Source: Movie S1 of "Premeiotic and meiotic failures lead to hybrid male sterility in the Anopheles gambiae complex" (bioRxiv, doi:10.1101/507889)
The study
The authors cross sibling species of African malaria mosquitoes (An. merus with An. gambiae or An. coluzzii) in both directions and compare the testes, germ cells and chromosomes of F1 hybrid males with those of pure-species males.

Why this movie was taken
It is part of the basic description of testis contents. Testes were dissected from adult males (2-5 days old in this part of the study) and squashed or crushed so that their contents could come out, then filmed with an Olympus BX41 phase contrast microscope and a UC90 digital camera. The caption links this file to the pure-species males, the reference for the hybrids; which species is shown is not stated. One panel; no fluorescent marker or stain is mentioned, so colours do not report any label. The file has 89 frames; frame interval, total time and scale are not given, and no clock or scale bar is visible in the frames seen.

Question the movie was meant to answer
What comes out of a crushed testis of a pure-species male, what does it look like, and does any of it move?

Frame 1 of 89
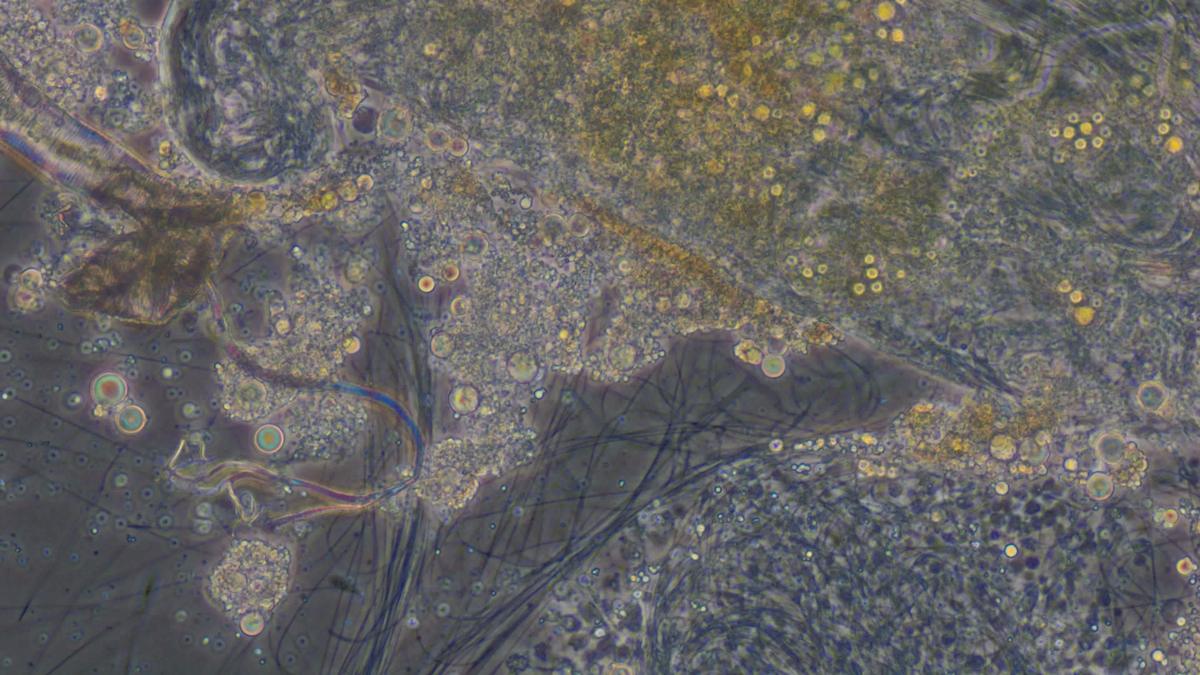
The testis of an adult male mosquito is a sheathed sac in which germ cells develop together in cysts. Spermatogonia divide, spermatocytes go through meiosis, and haploid spermatids elongate into spermatozoa with long flagella. In Anopheles generally, this starts before the adult emerges, so a male of 2-5 days should already store mature sperm. Crushing the organ tests whether a pure-species male has completed this sequence and whether the sperm can beat, the standard against which hybrids are judged.

Here the sheath has probably been breached. Long, hair-thin filaments, most likely sperm flagella, stream in loose bundles through the open fluid, and some lie singly. Swirled, parallel filaments still fill the large body behind a straight, sheath-like edge, and probably the rounded lobe near it, as expected of sperm packed in cysts or a reservoir. A neighbouring mass mixes filaments with many small, dark round bodies, perhaps earlier germ cells or spermatids, though phase contrast alone cannot stage them. The granular, droplet-rich clumps and yellow globules are probably fat body and pigmented tissue around the testis, and the refractile curved tube resembles a trachea. Spermatogenesis has apparently reached elongated sperm; one frame cannot show whether they move.

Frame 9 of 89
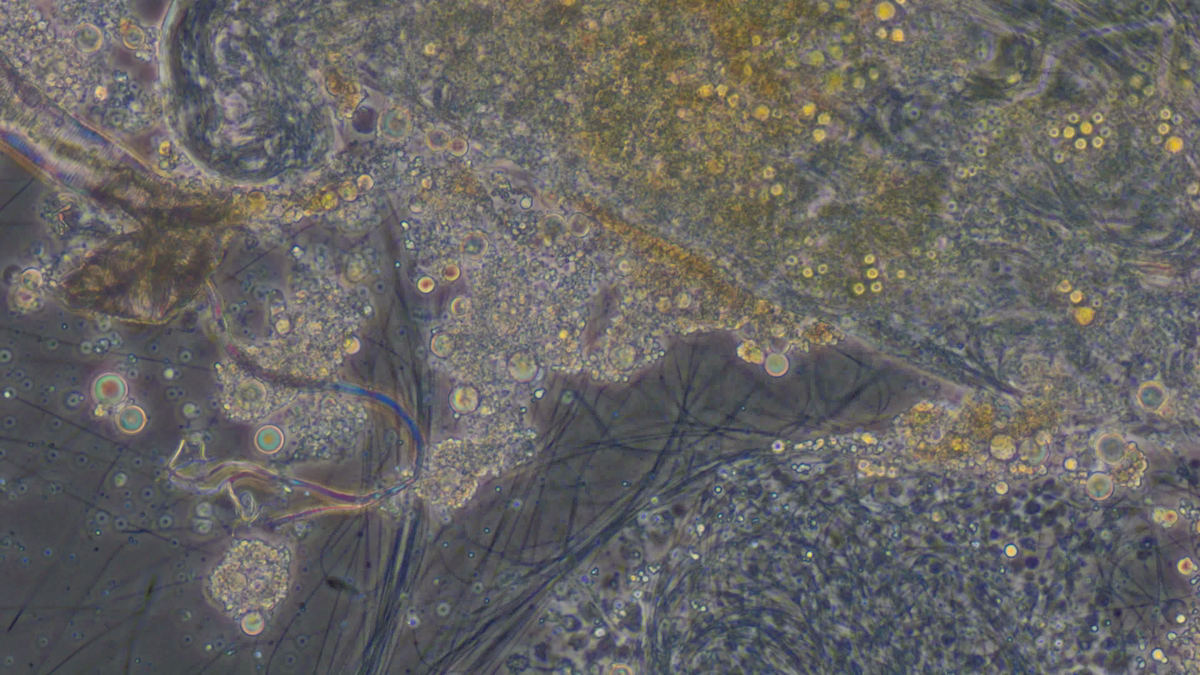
The sperm are probably motile, which the first frame alone could not show, but motility is patchy. In the fluid pocket beside the sheath-like edge, the loose flagella bend into new arcs and cross differently from frame to frame, and packed filaments in parts of the large body also shift their swirls. The filaments swirled in the rounded lobe stay still, and so do those lying among the round cells, except at the far fluid-filled edge of that mass. Still filaments may belong to spermatids that are not yet motile, or to sperm too tightly packed or too damaged to bend. The yellow globules and trachea-like tube keep their places, so drift of the tissue cannot explain the movement; passive bending in local currents remains possible for the thinnest strands.

The likely motor is axonemal dynein, which uses ATP to slide the flagellum's microtubule doublets and turns that sliding into bends. The moving filaments flex without clearly travelling, perhaps because neighbours and debris hold them. Beat rate cannot be measured without the frame interval. No new burst of release is visible.

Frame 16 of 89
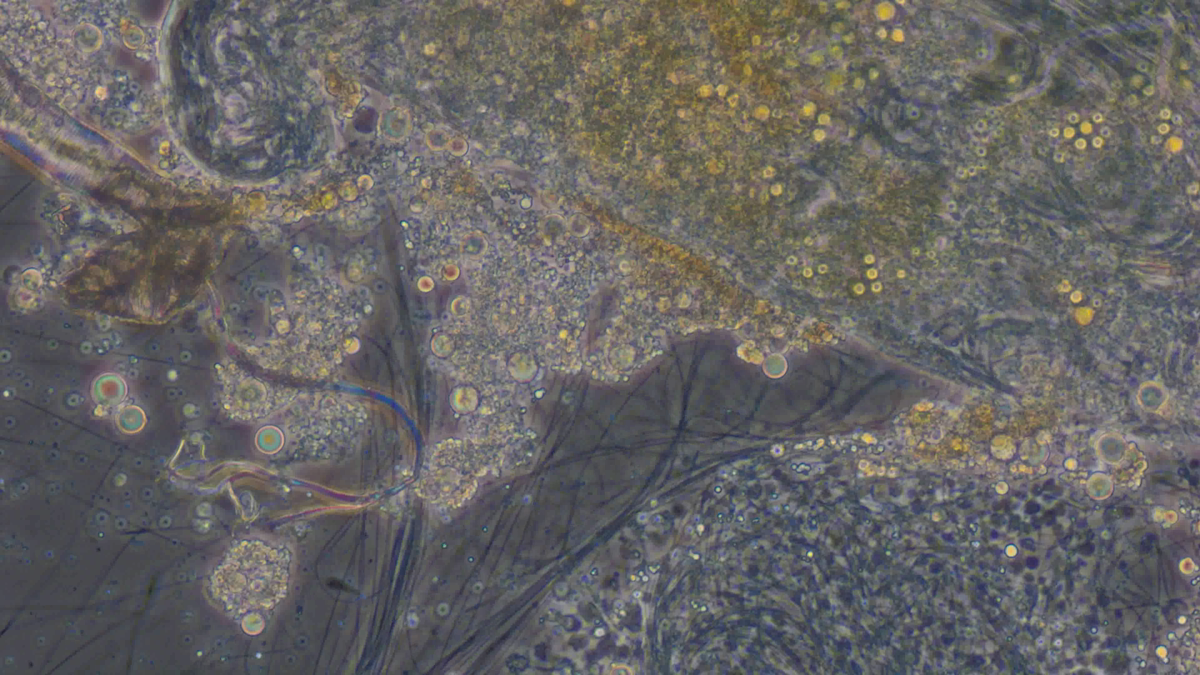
The sperm keep moving without making headway, which fits sustained flagellar beating better than a brief jolt from the crush. In the fluid pocket, the thin flagella go on changing their curves and crossings, while the droplet on its edge is only nudged by about a tenth of its width. Small particles beside the bundles creep slowly one way, so the fluid is not quite still, but a steady creep would not bend flagella in many directions at once. Behind the sheath-like edge, packed filaments rework their swirls around globules that hold their arrangement, so the sperm are moving within the tissue and the tissue itself is not flowing. Thicker bundles in the open fluid largely keep their course while strands inside them shift.

Continued beating needs ATP. Its source is uncertain: mitochondrial derivatives run along insect flagella, but in Culex mosquitoes they may be mainly elastic, with glycolysis or a phosphagen shuttle as other possible supplies (PMC9934393). These cells therefore seem to have kept some working energy metabolism after the crush. No sperm clearly swims away and no new mass leaves the testis, so this shows flagellar activity, not effective swimming.

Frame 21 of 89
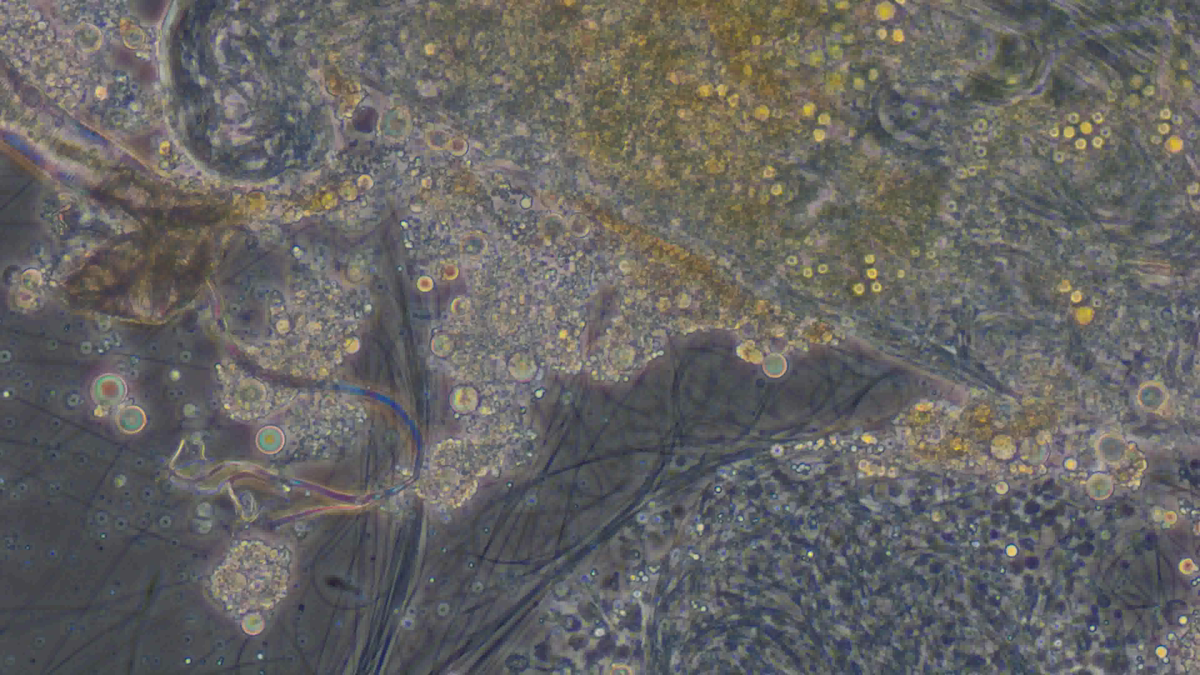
Packed sperm now appear to bend in groups as well as singly. At the narrow end of the large body, just inside the sheath-like edge, a bundle of parallel flagella loosens, and a narrow bright gap opens between its strands over several frames and persists. Deeper in, a broad curved band of filaments reshapes into a tighter loop, while the globule clusters beside it keep their pattern. The force therefore seems to arise locally among the flagella, not from renewed squashing.

Sperm from one cyst descend from the same founder cell and elongate side by side, so these bundles may be cyst-mates. Close neighbours would push on one another through contact and the thin fluid between them, which could turn many small beats into a shared bend. Slow elastic relaxation after the crush could also contribute to the gap. In the fluid pocket, loose flagella keep rearranging, but none clearly leaves, and the sheath-like edge holds.

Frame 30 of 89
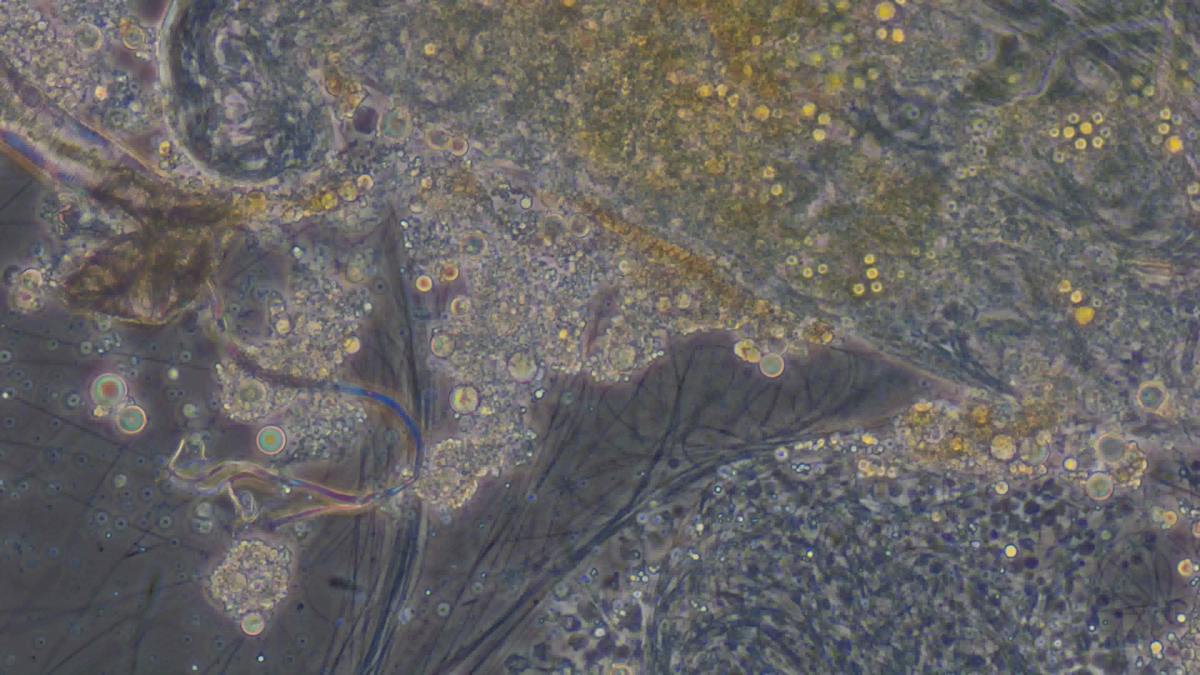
The flagella keep generating fresh bends, but the bundle at the narrow end of the large body does not by itself prove it. A slit between its outer strands closes within a few frames, while a wedge-shaped gap beside it stays open and the strands next to it draw together. Flagella pushing on neighbours could do this, and so could a bundle still settling after the crush.

The loose flagella are better evidence. In the fluid pocket, a thick diagonal strand loosens, and by the end two thin flagella arch side by side across the narrow part, where strands had crossed irregularly. The droplet on the pocket's margin moves by only about a tenth of its width, so bulk flow remains a poor explanation. Deeper in, the curved bands loosen and re-form around globule clusters that hold their pattern. Dynein-driven bending is therefore probably still powered, but crowding or tethering seems to turn it into local reshuffling: no sperm clearly swims free, and the thick bundles keep their course.

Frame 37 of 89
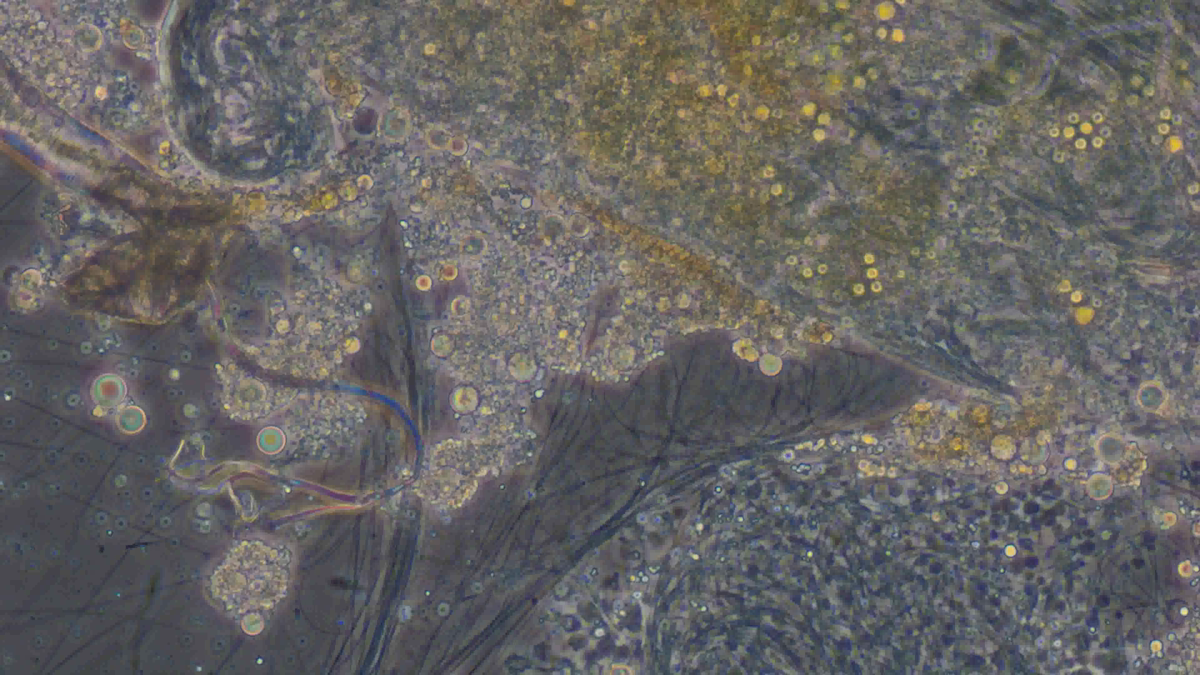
The sperm continue to bend without getting anywhere, but the bundle at the narrow end of the large body is moving differently from the loose flagella. The gap between its strands keeps nearly the same size through this interval and drifts slowly along the sheath-like edge, while the strands above it gather into a single dark band. A slow shift in one direction fits packed flagella settling, or being pushed steadily by their neighbours, better than beating strands that open and close a space.

In the fluid pocket, the two arched flagella in the narrow part hold their curve, while below the droplet other strands bend into new, rounded loops. Some flagella therefore change shape within a few frames as others nearby keep a bend, which argues that each is bent by its own motor, or its own tether, and not by one shared current. Held at one end or by neighbours, a beating flagellum would spend its work on reshaping. The globule clusters, sheath-like edge and main course of the thick bundles hold, and no new sperm release is visible.

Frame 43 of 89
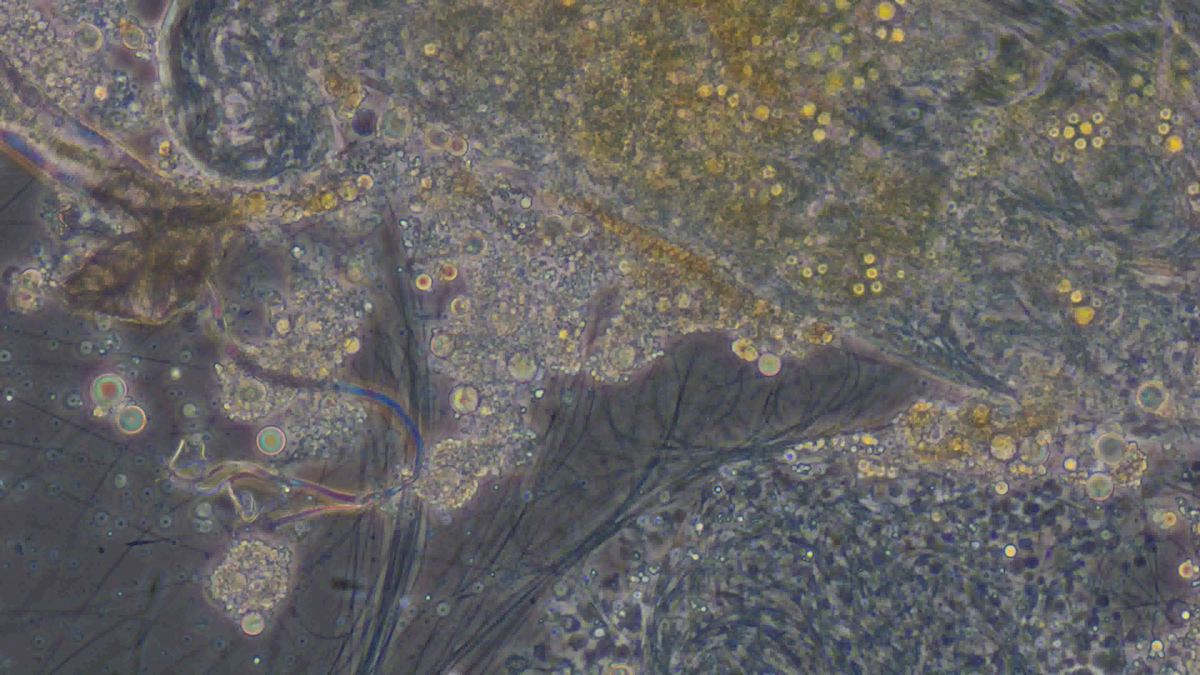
The loose flagella in the fluid pocket now bend more alike. Toward its narrow end, the two arched strands lengthen and further strands beside them bow the same way, roughly side by side, while the sheath-like edge holds still. Closely spaced flagella can align their bends because each moves the thin fluid around its neighbours, as reported for bull sperm and shown directly for algal flagella (PMC4113993). These may also be anchored along the thick bundle beside them, which would give them a common orientation. A small local current could bow them together too, so the matching arcs do not prove synchronised beating. Below the droplet, a separate strand draws into a rounded loop, so alignment is local.

Inside the large body, the dark band at the narrow end keeps leaning slowly away from the tip and carries its small gap along almost unchanged, which still looks like steady settling. The deeper bands redraw their curves around globules that keep their pattern. No sperm clearly travels away and no new release is visible.

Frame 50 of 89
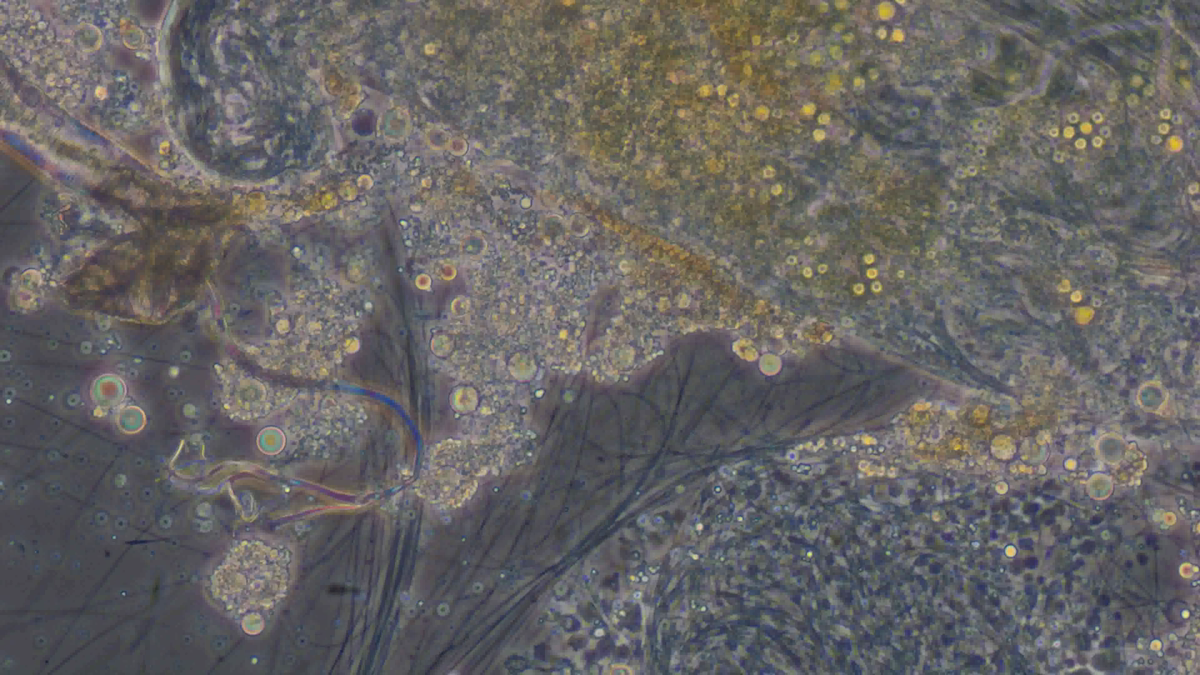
The sperm lose the alignment they briefly showed, so their bending is probably only loosely coordinated. In the fluid pocket, the similarly bowed arcs give way to flatter strands that cross at several angles, and one flagellum near the sheath-like edge curls into a small loop. A lasting current would tend to keep the strands bowed together. Independent beats drifting in and out of step would produce this turnover, although brief local eddies remain possible.

Inside the narrow end of the large body, the strands consolidate into one smooth, curved band that goes on leaning the same way, while its gap shrinks. This one-way change contrasts with the turnover of the loose flagella and need not be powered by beating. Deeper in, packed flagella lie as slanting, nearly parallel strands, perhaps cyst-mates pressed side by side.

The round bodies in the neighbouring mass keep their places, as expected if they lack a working flagellum, but the filaments between them are still as well. Being elongated is therefore not enough: some of these cells may be immature or too tightly held to bend. None clearly swims away.

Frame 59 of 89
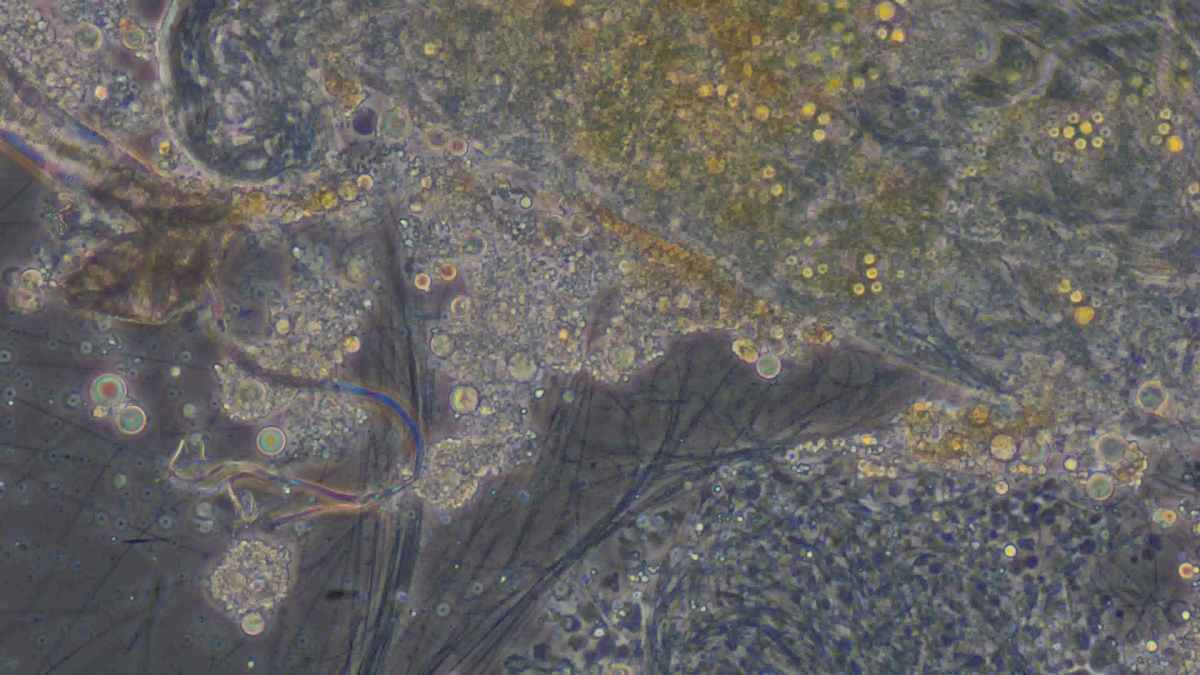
The sperm's loose coordination comes and goes. In the fluid pocket, the flat, crossing strands give way to several rounded arcs bowed roughly alike near the narrow end, and at least one then looks curled into a tighter hook. Neighbouring flagella probably drift in and out of step, sharing a bend when their beats or the thin fluid between them happen to match. Such strong curvature, in an axoneme that resists bending, suggests that dynein is still doing work, although a tethered flagellum buckled by its neighbours could look similar.

Inside the large body, the band at the narrow end leans further in the direction it has kept so far, but more slowly, and its gap goes on shrinking. A movement that slows without turning back looks more like a packed bundle settling than a beat. Deeper in, slanting strands swing flatter while nearby globules hold their pattern, so flagella still shift far from the sheath-like edge. The thick bundles keep their course, and no sperm clearly swims free.

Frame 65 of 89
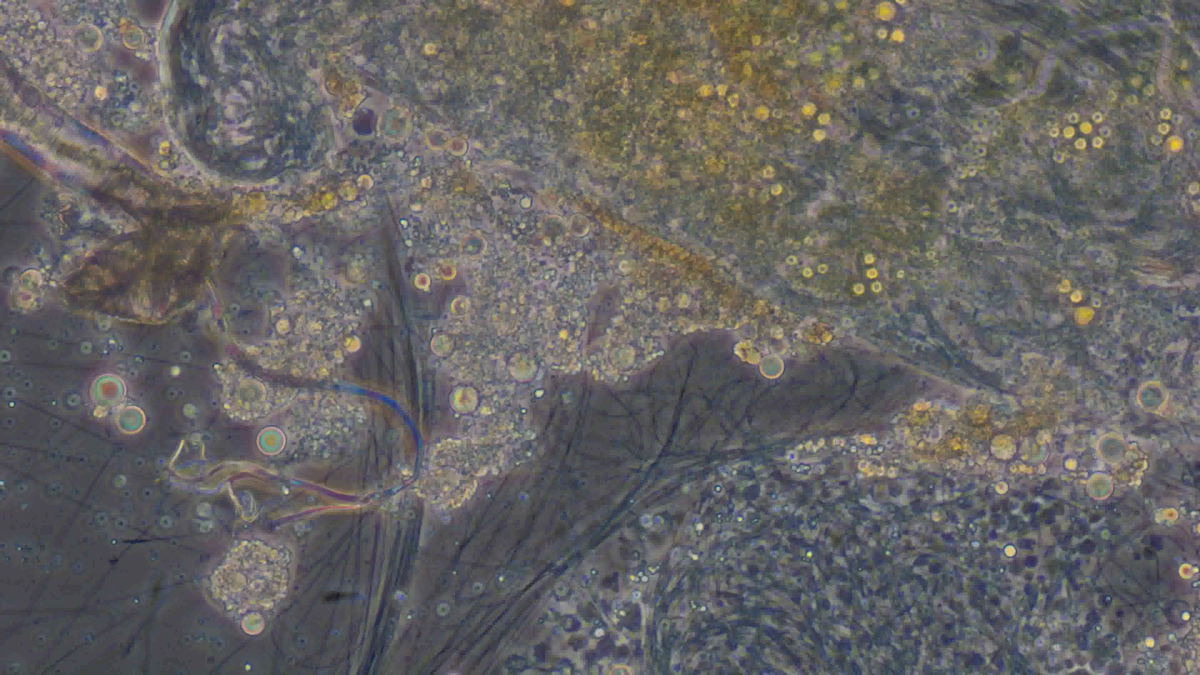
The tightly hooked flagellum was a passing bend and not a fixed kink, which favours active beating. In the fluid pocket, the hook opens within a frame or two into a set of rounded arcs lying side by side. Their lower ends then draw to one point, and by the end the arcs have closed up into a single broad, thicker arc, so several flagella probably now lie together along one bend. An axoneme damaged in the crush or pinned into a buckle should keep its shape, whereas one whose dyneins switch activity between its two sides can curl and straighten repeatedly. Contact or fluid between close neighbours could have gathered the strands, and moving neighbours could still buckle and release a hook, so neither event alone is decisive.

Inside the large body, the band at the narrow end has almost stopped leaning, and the flattened strands deeper in keep much the same arrangement around globule clusters that hold their pattern. No sperm clearly swims free, and the thick bundles, probably tethered or crowded, keep their course.

